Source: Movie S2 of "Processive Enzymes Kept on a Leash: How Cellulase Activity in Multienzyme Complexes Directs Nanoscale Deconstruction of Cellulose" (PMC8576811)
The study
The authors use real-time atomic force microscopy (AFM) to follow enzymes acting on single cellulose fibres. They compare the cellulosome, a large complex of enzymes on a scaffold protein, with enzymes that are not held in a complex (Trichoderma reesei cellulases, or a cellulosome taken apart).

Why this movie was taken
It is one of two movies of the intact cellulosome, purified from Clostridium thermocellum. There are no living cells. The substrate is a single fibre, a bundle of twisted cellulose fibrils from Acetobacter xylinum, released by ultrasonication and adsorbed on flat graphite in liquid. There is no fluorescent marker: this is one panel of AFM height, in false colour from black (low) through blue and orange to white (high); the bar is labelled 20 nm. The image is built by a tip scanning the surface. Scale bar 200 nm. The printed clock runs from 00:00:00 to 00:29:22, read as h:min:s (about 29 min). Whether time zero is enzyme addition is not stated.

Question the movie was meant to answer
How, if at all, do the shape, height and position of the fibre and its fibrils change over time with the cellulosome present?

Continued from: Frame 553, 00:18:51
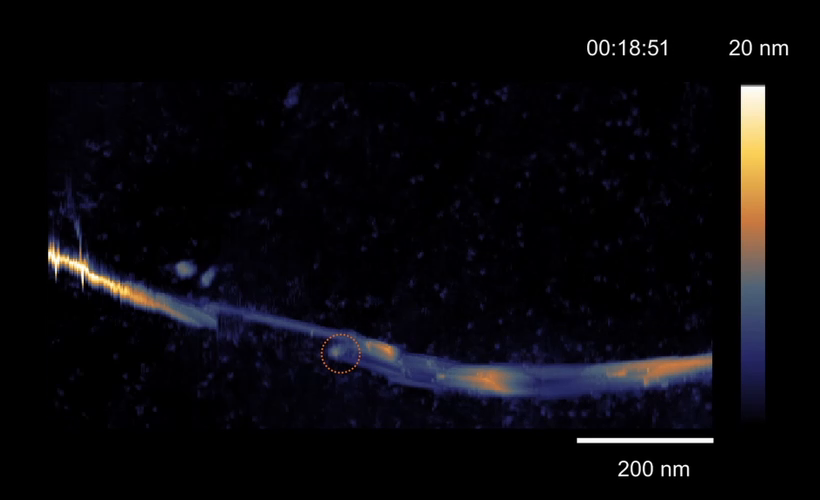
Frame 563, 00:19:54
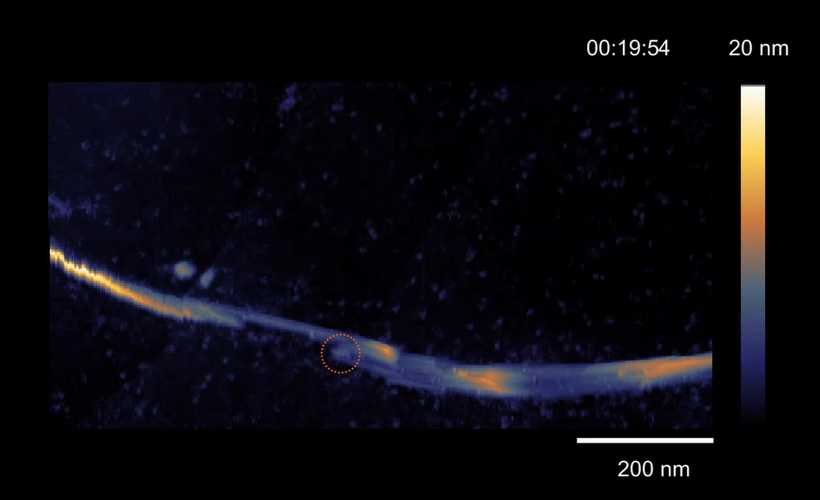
The compact stretch has lost height that does not come back, although its lower fibrils are still there. At 18:51 those fibrils stopped abruptly with streaks beyond, but now they taper smoothly about 35–40 nm farther, alongside the bridging fibril, so little of this end was digested. Frayed fibrils held only at one end would probably swing and re-adsorb like this, leaving their sides open to a cellulosome. Upstream of them, the middle of the crest stays about 3–5 nm below its 17:48 level now that the outline is smoother, so poor tracking alone does not explain the drop. Its cross-section there has fallen by only about a tenth, so some fibrils probably slumped sideways while others were eroded or released.

The circled body is fainter and less compact at the frayed end of the ribbon. A complex rearranging or leaving, or a cellulose end uncurling, would fit, and the ribbon beneath shows no clear new cut.

The tall spikes on the upstream crest are gone, and a low, short piece lies on the graphite beside it, possibly what remains of the peeled arm. The bridging fibril remains continuous and the downstream patches largely keep their shape.

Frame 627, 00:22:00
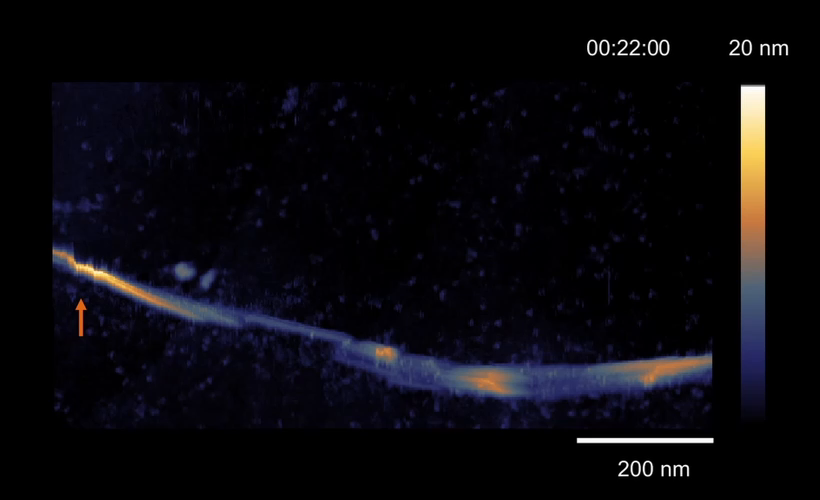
The compact stretch has probably begun to fail near the upstream edge of the view, where the authors' arrow returns. At 20:57 its crest runs straight and smooth past the arrow, so the serrations at 19:54 were not lasting damage. By 22:00 it steps sideways just upstream of the arrow, the piece beyond is several nanometres lower, and the rest of the crest looks slimmer. Cellulosomal endoglucanases could have cut enough fibrils here for the bundle to kink, with tip force or released strain moving the weakened part. The step is abrupt along one scan line near the scan's edge, so a tracking slip could mimic it; persistence would favour damage.

At the ribbon's frayed end the circled body is no longer distinct, consistent with a complex leaving or cellulose flattening. The raised patch just downstream has shrunk to a smaller, lumpy remnant, suggesting erosion or fibril rearrangement there. The bridging fibril remains uncut.

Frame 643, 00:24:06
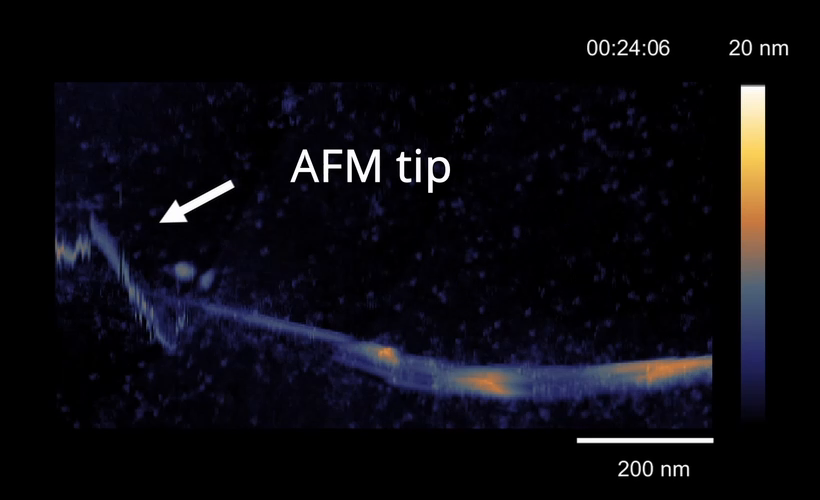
The compact core has come loose and swung off its course. By 24:06 a stretch about 230 nm long lies roughly 40° across its old line, its upstream end to one side and its downstream end to the other, where it doubles back in streaks toward the bridging fibril. Upstream of it, a jagged segment lies near the original line. The authors label the AFM tip here, and the two nearby bodies have not moved, so drift is unlikely. No scan is shown between 22:00 and 24:06, so the start of the failure is not seen.

I suspect cellulosomal cuts had weakened the core or its hold on neighbouring fibrils, and ordinary scanning force then moved it. The swing itself is mechanical, not digestion. The sideways step seen at 22:00 could mark the weak point, but the jagged segment may be part of the same moving piece imaged before it turned, and a break beyond the view is equally possible. The displaced piece is at most about 9 nm high, against up to 18 nm at 22:00, which would fit lost or separated fibrils, though streaks show it moving under the tip, so its height is unreliable.

A thin residue along the old course still meets the bridging fibril, and the downstream ribbon is nearly unchanged.

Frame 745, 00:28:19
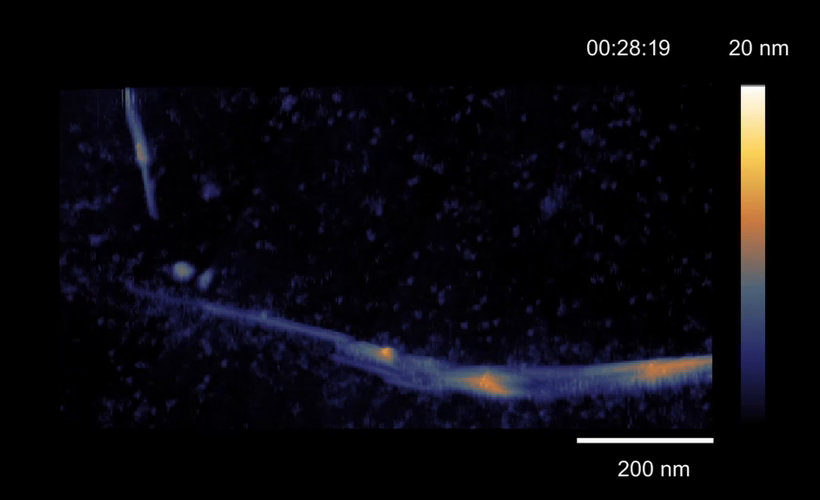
The separated piece of bundle is now loose cellulose that the tip moves about, while fibrils that stayed stuck to the graphite remain as a thin trace. At 25:10 it lies straight and well away from its old course, with about 225 nm in view, running out of the field at its far end and with no connection to the downstream ribbon. At 26:13 it is smeared and broken up in the scan, and from 27:16 to 28:19 about 190 nm of it rests at a new angle, its remainder probably outside the view. This motion is mechanical, so the shorter visible length is no evidence of digestion.

At 25:10 its crest is mostly 8–10 nm high, with one spot near 13 nm, and the jagged segment upstream is gone. That segment was therefore probably part of this moving piece, and where the core broke stays unknown. Crests of 8–10 nm are still lower than the highest part of the core had been, so some fibrils may have separated from it.

Low specks are now dense on the graphite along the vacated course; they could be adsorbed protein or cellulose fragments. A low body, about 4 nm high, left on the graphite from 26:13 could be shed cellulose or a cellulosome. Small bumps on the bridging fibril come and go, as transient binding might, yet that fibril stays uncut at about 6 nm high and the raised patches largely persist.

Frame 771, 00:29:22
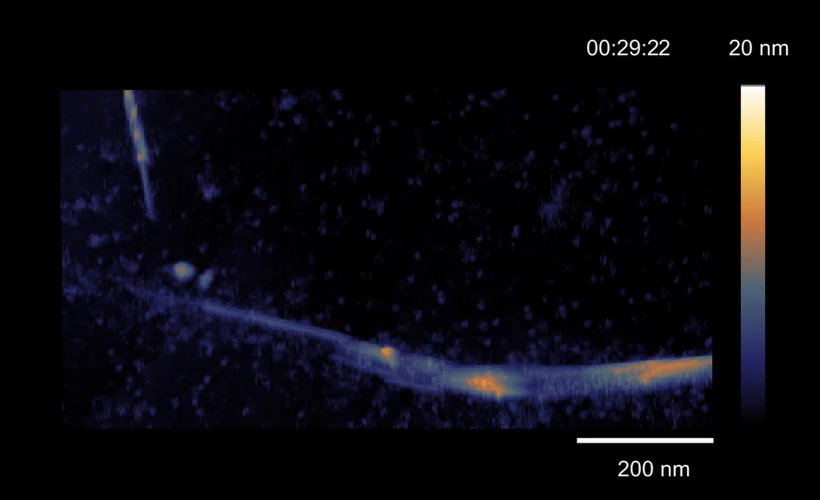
The cellulose is nearly static over this last scan, so the mechanical collapse has paused and any digestion is too slow to see in one minute. The detached piece keeps its position and its roughly 190 nm visible length, so it has probably re-adsorbed to the graphite. Its crest now carries several separate high spots where one stood out before; these could be bound cellulosomes, twists or uneven tip tracking. The small bump on the bridging fibril has almost faded and the fibril beneath is uncut, which fits brief binding without lasting damage. The low body on the graphite looks more ragged but keeps its height of about 4 nm, so its identity stays open.

Across the movie, the fibre opened, lost fibrils and came apart where it was loosened or weakened, while much of the downstream ribbon survived. I suspect cellulosomal cuts weakened these sites and scanning force moved the pieces, but without an enzyme-free control in this movie, their shares cannot be separated.

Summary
Tightly packed glucan chains protect cellulose, so a cellulosome must start at exposed surfaces, ends or defects. From other work, endoglucanases cut within chains and the exoglucanase Cel48S runs along them (PMC5766998), with CipA holding nine enzymes at the substrate (PMC5069625).

The bundle first lost cellulose where it was already loosened. A raised fibril was lowered and broken up between about 05:35 and 09:23, and the neighbouring strand came free of the ribbon by 11:29. That left a loose end, and an outer layer of the compact stretch was peeled aside during the 13:36 scan, still joined upstream at 14:39; most of it was gone from its place by 16:45. The remaining core thinned: near its middle the crest fell from about 20 nm at 13:36 to 16 nm at 17:48 and 12 nm by 18:51, and stayed there to 22:00. By 24:06 it had swung off its course. A piece of it ended on bare graphite, leaving a thin residue and the bridging fibril, while much of the downstream ribbon persisted to 29:22.

Enzymatic cuts probably weakened these sites, but scanning force clearly moved loosened pieces, so digestion and displacement are mixed.

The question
The fibre changed greatly in shape, height and position, but unevenly. It opened and lost local height (03:09 to 09:23), freed a strand (10:26 to 11:29), split lengthwise (12:32 to 13:36), thinned in its core (13:36 to 18:51) and lost that core by displacement (22:00 to 25:10). The downstream ribbon mostly kept its course, with smaller relief changes; its nearest raised patch shrank but kept its peak of about 12 nm. No isolated strand clearly shortened steadily from its end. The core's high part did draw back toward its upstream end, mainly in two steps (15:42 to 16:45 and 17:48 to 18:51), while low fibrils beneath stayed, so this was layer loss or slumping and not clean shortening.

The movie answers what changed clearly, except for core thinning hidden early on by the saturated height scale. It answers only partly whether the cellulosome caused it: there is no enzyme-free control here, and the tip moved cellulose. In the companion movie of free *T. reesei* cellulases, a scanned fibre thinned in place over nearly two hours and no long piece was seen to swing away, so scanning need not cause such swings; fibre and scan conditions may differ.

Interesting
The compact stretch was lost while the flat ribbon survived. Firm adsorption may shield a ribbon from enzymes and tip force, whereas a tall bundle exposes more sides. The contrast is clear, the cause uncertain. Scanning both forms with inactive cellulosomes and at several tip forces would separate these effects.

The bridging fibril stayed uncut and about 6 nm high, although its neighbours disappeared. It may present a resistant crystal face or lack defects. I am confident that it persisted, but not why. Longer imaging, and exposing similar fibrils to defined enzyme mixtures, could test this.

Rounded bodies appeared at the ribbon's frayed edges at 11:29 and around 17:48 to 18:51, then faded within a few minutes. They could be cellulosomes visiting exposed ends briefly, or curled cellulose; I am unsure which. Fluorescent cellulosomes imaged together with AFM, alongside complexes lacking CipA's binding module, would identify them and measure how long they stay.

